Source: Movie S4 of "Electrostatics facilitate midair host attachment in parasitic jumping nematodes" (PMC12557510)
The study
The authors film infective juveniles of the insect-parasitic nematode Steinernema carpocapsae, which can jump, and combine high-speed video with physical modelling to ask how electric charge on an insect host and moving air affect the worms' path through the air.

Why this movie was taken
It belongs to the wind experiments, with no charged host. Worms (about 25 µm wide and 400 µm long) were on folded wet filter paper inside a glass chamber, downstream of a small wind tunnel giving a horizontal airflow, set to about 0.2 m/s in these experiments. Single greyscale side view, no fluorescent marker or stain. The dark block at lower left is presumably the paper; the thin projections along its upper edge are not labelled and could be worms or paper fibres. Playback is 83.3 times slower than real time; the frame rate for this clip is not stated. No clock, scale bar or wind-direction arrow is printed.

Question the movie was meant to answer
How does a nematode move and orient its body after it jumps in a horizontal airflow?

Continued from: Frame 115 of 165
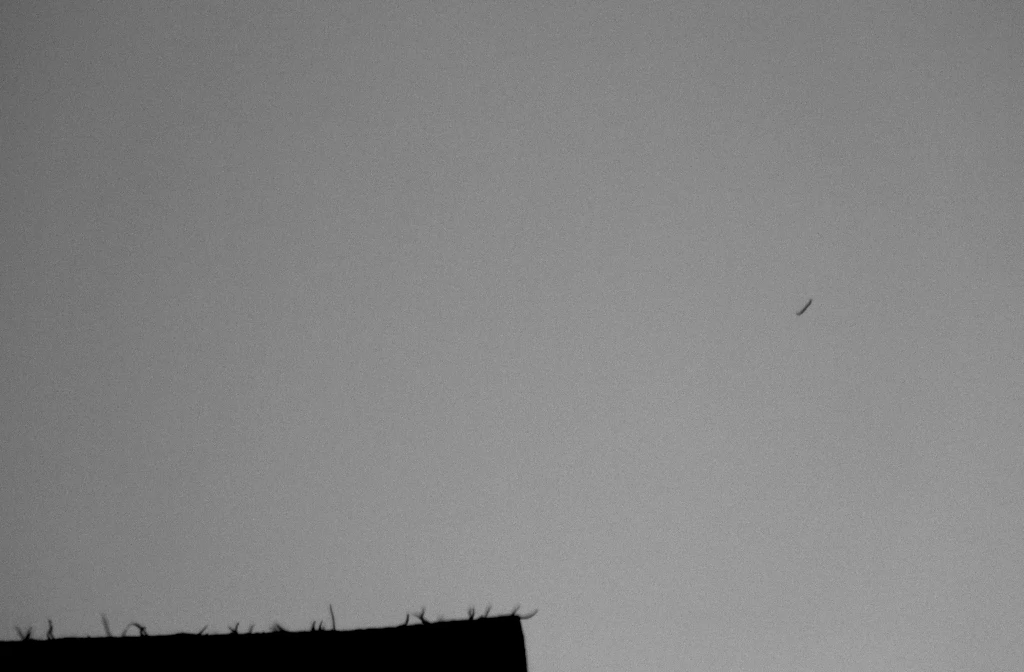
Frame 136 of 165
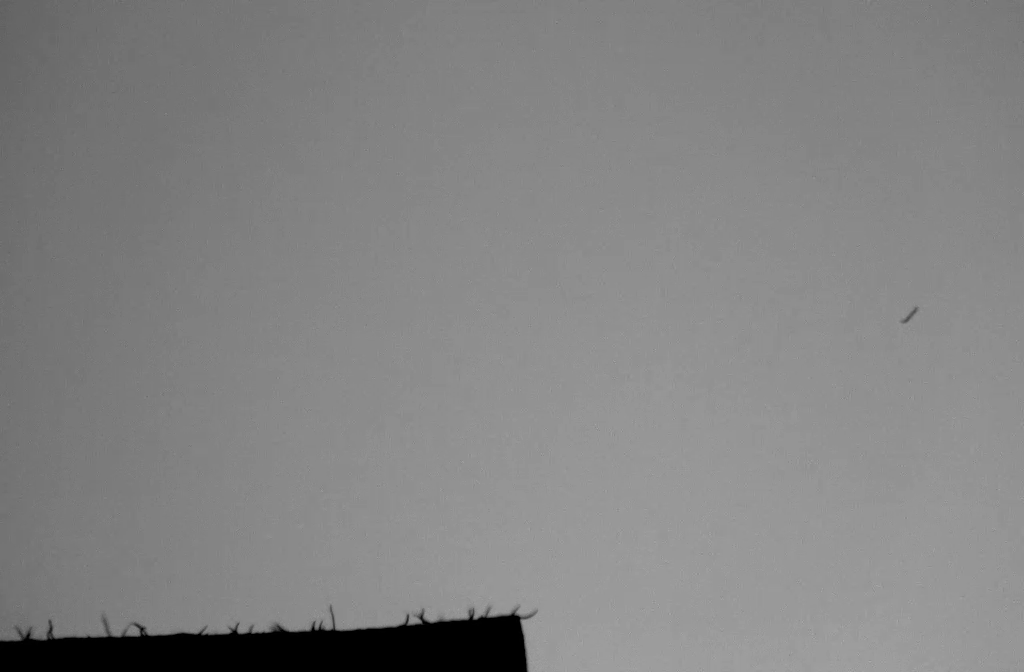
The juvenile is now sinking clearly but slowly while the airflow carries it on. It travels nearly four and a half body lengths downwind, perhaps a few per cent slower than before, and drops about a third of a body length. The descent quickens only slightly through the interval. At the assumed playback rate it descends at roughly 0.012–0.015 m/s, still well below the still-air settling speed; over these 8–11 ms a worm settling in still air should fall about one and a half body lengths. Weak rising air is still the best explanation. Slow sinking lengthens the time wind can carry the worm.

The body stays near diagonal with the same shallow bow. The earlier reversal of the bend took a similar time, so any roll has probably slowed, with drag damping the remaining spin. No turn toward broadside appears, and neither active steering nor reshaping is evident.

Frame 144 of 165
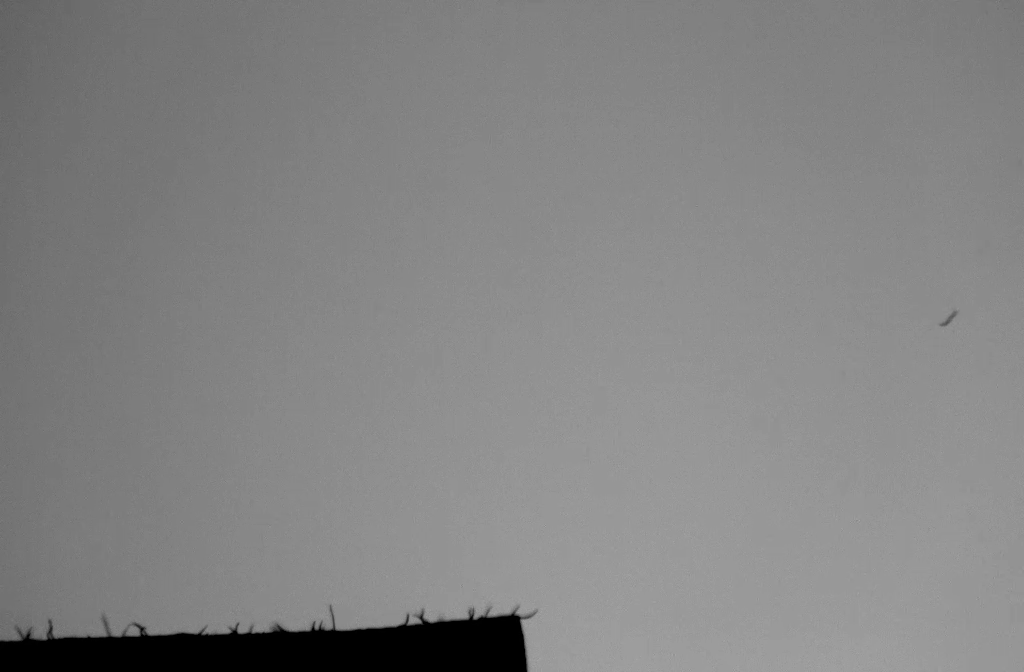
The juvenile is drifting with the wind and sinking slowly, but a little faster than before. It travels just over one and a half body lengths downwind at nearly its earlier pace and drops about a seventh of a body length, so its descent per frame is about a fifth quicker than in the last interval. By now the worm has been past its peak for roughly 26–33 ms at the assumed playback rate. In still air it should approach its settling speed with a time constant of about 10 ms, so incomplete acceleration can no longer explain the slow descent. Weakly rising air that fades as the worm moves away from the paper fits better: it would hold the descent low yet let it quicken. Camera tilt alone would need to be roughly 10–20 degrees and would not by itself make the sinking speed up.

The tilt stays near diagonal. The upwind end looks slightly more bent, but at this resolution neither slow roll nor muscle bending can be inferred. The stable posture gives no sign of steering or broadside turning.

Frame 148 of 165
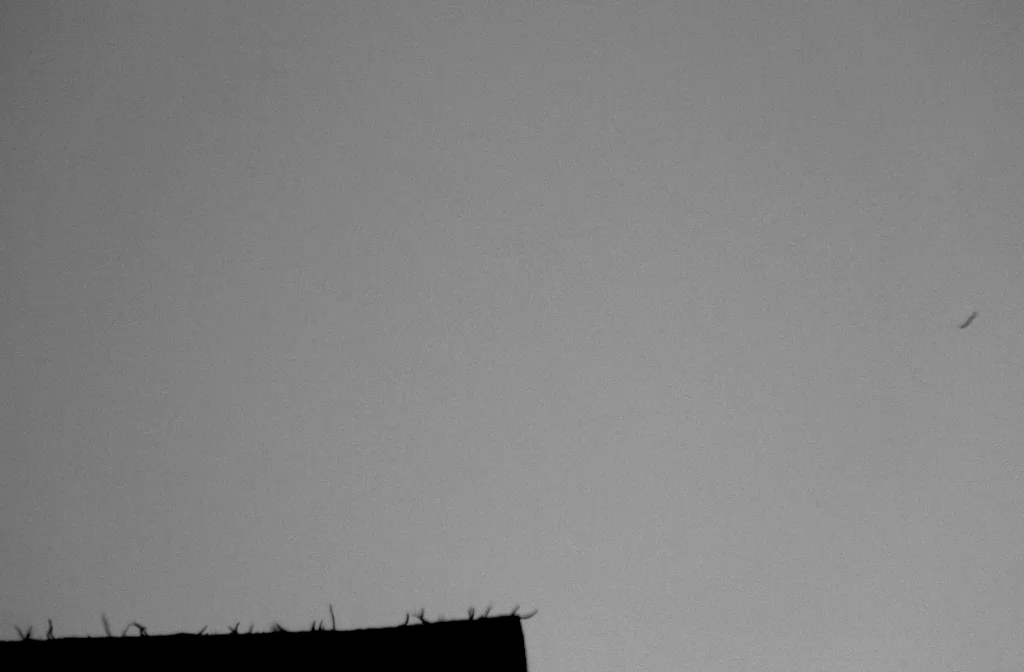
The juvenile keeps travelling as a nearly passive passenger of the airflow, with no visible change in how it is carried. Over these four frames it drifts a little under one body length downwind at nearly its earlier pace and sinks by no more than about a tenth of a body length. That is consistent with the slow descent already described, but too small to refine the case for rising air.

The body holds its near-diagonal tilt, so spin in the viewing plane remains undetectable over roughly 1.6–2 ms at the assumed playback rate. The bend at the upwind end neither builds nor relaxes, so the shallow bow is a lasting feature of how the worm is seen here and not the start of a bending movement, although an interval this short cannot rule out slow muscle activity.

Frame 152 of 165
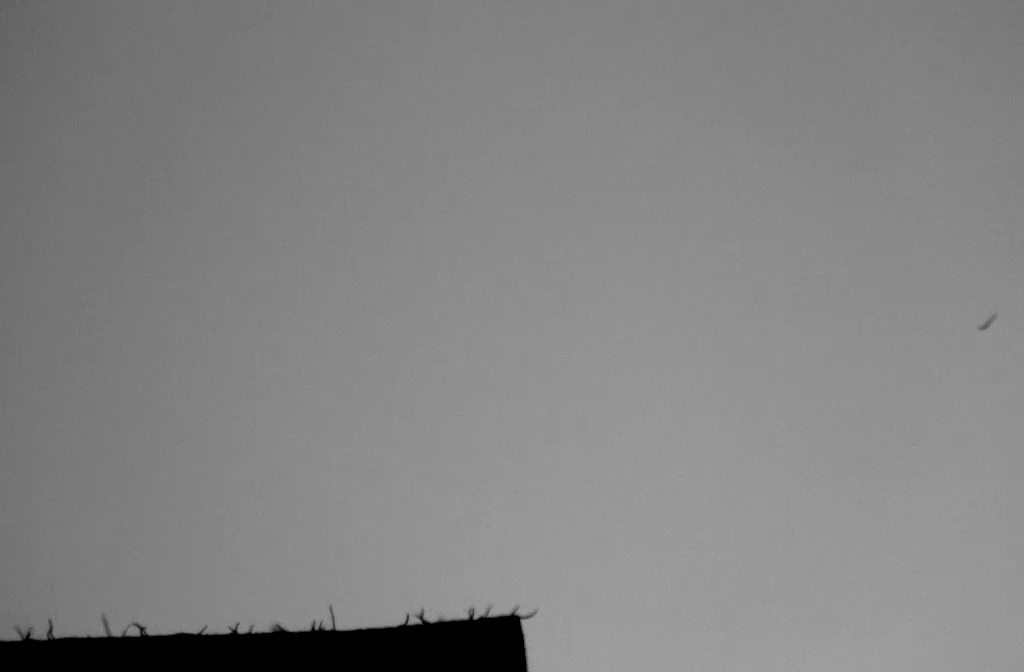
The juvenile is still being carried passively by the airflow and has not visibly changed its behaviour. Over these four frames it drifts a little under one body length downwind at nearly its earlier pace and sinks by about a tenth of a body length, close to the slow descent already described. Adding up the small drops since the level stretch near frame 83, the worm has lost only about one body length of height while travelling roughly fifteen downwind. The jump supplied the height, and the wind now turns that height into distance.

The body holds its near-diagonal tilt, with no sign of renewed tumbling or a turn broadside. The upwind end still lies slightly flatter than the rest, so the shallow bow persists. A difference this small and steady gives no evidence of muscular bending, although roughly 2 ms is too short to exclude slow muscle activity.

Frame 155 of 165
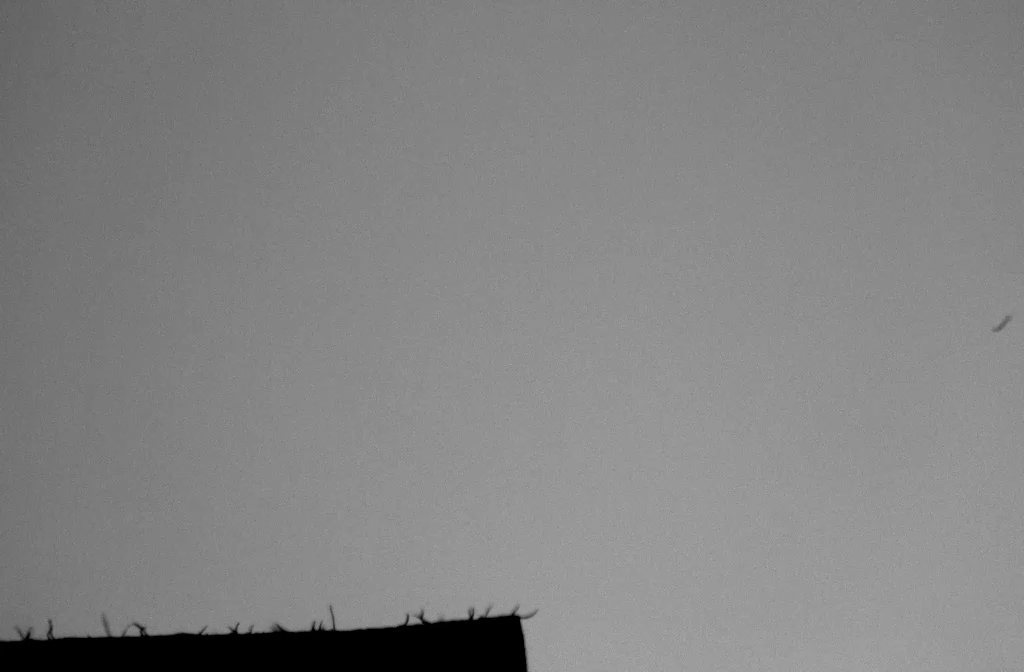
The juvenile did not visibly change its behaviour: the airflow still carries it downwind as it slowly sinks. Over these three frames it drifts about 0.6 of a body length at its earlier pace and drops by less than a tenth, too little to refine the sinking rate or the case for rising air. The near-diagonal tilt holds, so any remaining spin in the viewing plane is too slow to detect over roughly 1.2–1.5 ms.

The flatter upwind end is present in all four frames, which supports a persistent shallow bow rather than blur. Air forces probably do not cause this bend. At near-steady sinking, drag only about balances the worm's few-nanonewton weight, and by the bending stiffness measured in other nematodes, that is far too weak to curve a pressurised body noticeably. Resting body shape or muscle tone is likelier, although this view cannot separate them.

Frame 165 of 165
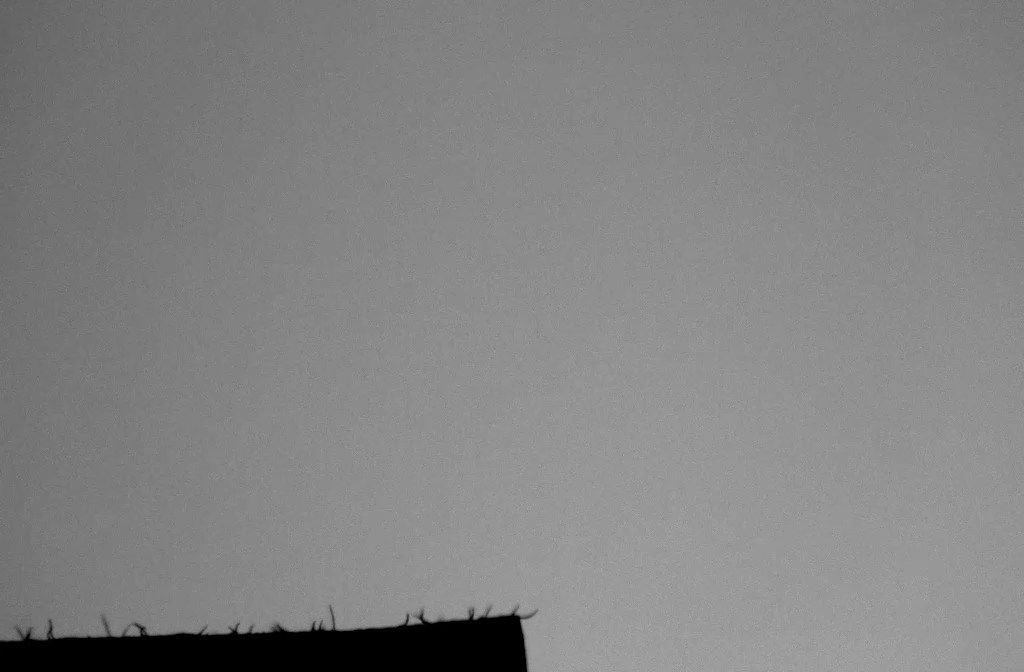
The juvenile leaves the field still airborne, drifting with the wind and slowly sinking. It keeps nearly its earlier pace, about one body length in five frames, and the same diagonal tilt while its body is measurable. Only its upwind end remains in view at frame 160, and it is gone by frame 162. The flight therefore ends here because of the camera's limited view; no landing is seen.

The worm exits roughly 12–13 body lengths above the paper's edge, about 5 mm. If my timing and its last sinking rate hold, falling back to that level would take about 0.3 s, enough for several centimetres more drift. At the still-air settling speed it would be nearer a centimetre or two. So a jump of millimetres can probably become centimetres of dispersal, with the wind choosing the direction.

Overall, the worm tumbles at launch, loses that spin, is turned slowly first one way and then the other, and then rides passively without aligning broadside. Back on the paper, most projections stay still, but the tip of one forked projection near the free corner has leaned slowly upwind over the clip by roughly a fifth of a body length. A living juvenile waving while it stands would do this, though a fibre moved by drying or by the air cannot be excluded.

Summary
*Steinernema carpocapsae* infective juveniles jump by storing elastic energy in a bent body held by a water film, as known from other work. Here one juvenile springs upright from a low tuft on the paper within a single frame (frame 8) and is airborne by frame 9. At an assumed 24–30 frames per second, each frame represents about 0.4–0.5 ms.

It rises almost vertically at roughly 0.8–1 m/s and tumbles until about frame 26. Drag probably takes most of its launch speed, while its sideways speed grows by about two thirds by frame 31 and then holds at roughly 0.16–0.22 m/s. It levels off and peaks near frame 79 (roughly 28–35 ms after it becomes airborne), nearly 14 body lengths (about 5.5 mm) above its perch.

It then drifts with the air, perhaps slowing by several per cent late on. It sinks slowly from about frame 100, gradually faster, and leaves the view by frame 162, still airborne, after about 60–76 ms. Jumping supplies height; wind turns it into distance.

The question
The movie answers this partly. The path is clear: a steep climb dominated by launch momentum, growing sideways drift (to frame 31), then near-constant drift with slow sinking. In the study's still-air jump at the same slow-down, sideways speed dies away after launch; here it grows and is maintained, so wind is the likely carrier.

Orientation is less clear. The worm tumbles in one sense, turns back to near-level (about frames 27–55), then turns the other way to diagonal (about 58–109) and stays there. Because the turn reverses twice, leftover launch spin cannot explain the later rotation; air torque on the bent body probably does. It shows no lasting alignment with the flow or broadside. A single side view hides roll and depth, absolute speeds depend on the assumed frame rate, and landing is not seen.

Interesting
First, the juvenile sinks at only about 0.01–0.02 m/s, four to five times slower per frame than the still-air juvenile, and its path curves over at the top roughly ten times more gently. Weakly rising air, perhaps deflected by the paper, could prolong its flight. Confidence is moderate: the comparison needs only a shared frame rate, but it rests on two worms. Tracer particles and dead worms dropped in still and moving air would test this.

Second, its bend fades by about frame 91 and reappears reversed by frame 109, while its outline shortens. A persistently curved body rolling about its long axis and tipping out of view would explain this; muscular reshaping is less likely. Confidence is moderate. Two synchronized cameras could separate roll from bending, and paralysed or killed worms launched artificially would show whether muscle tone sets the curve.

Third, it keeps a diagonal posture for about 50 frames after its turning stops. Curvature or uneven mass might set that posture, influencing which end touches a host first. Confidence is low from one flight. Many flights, with head and tail identified and followed to contact, would show whether it recurs.

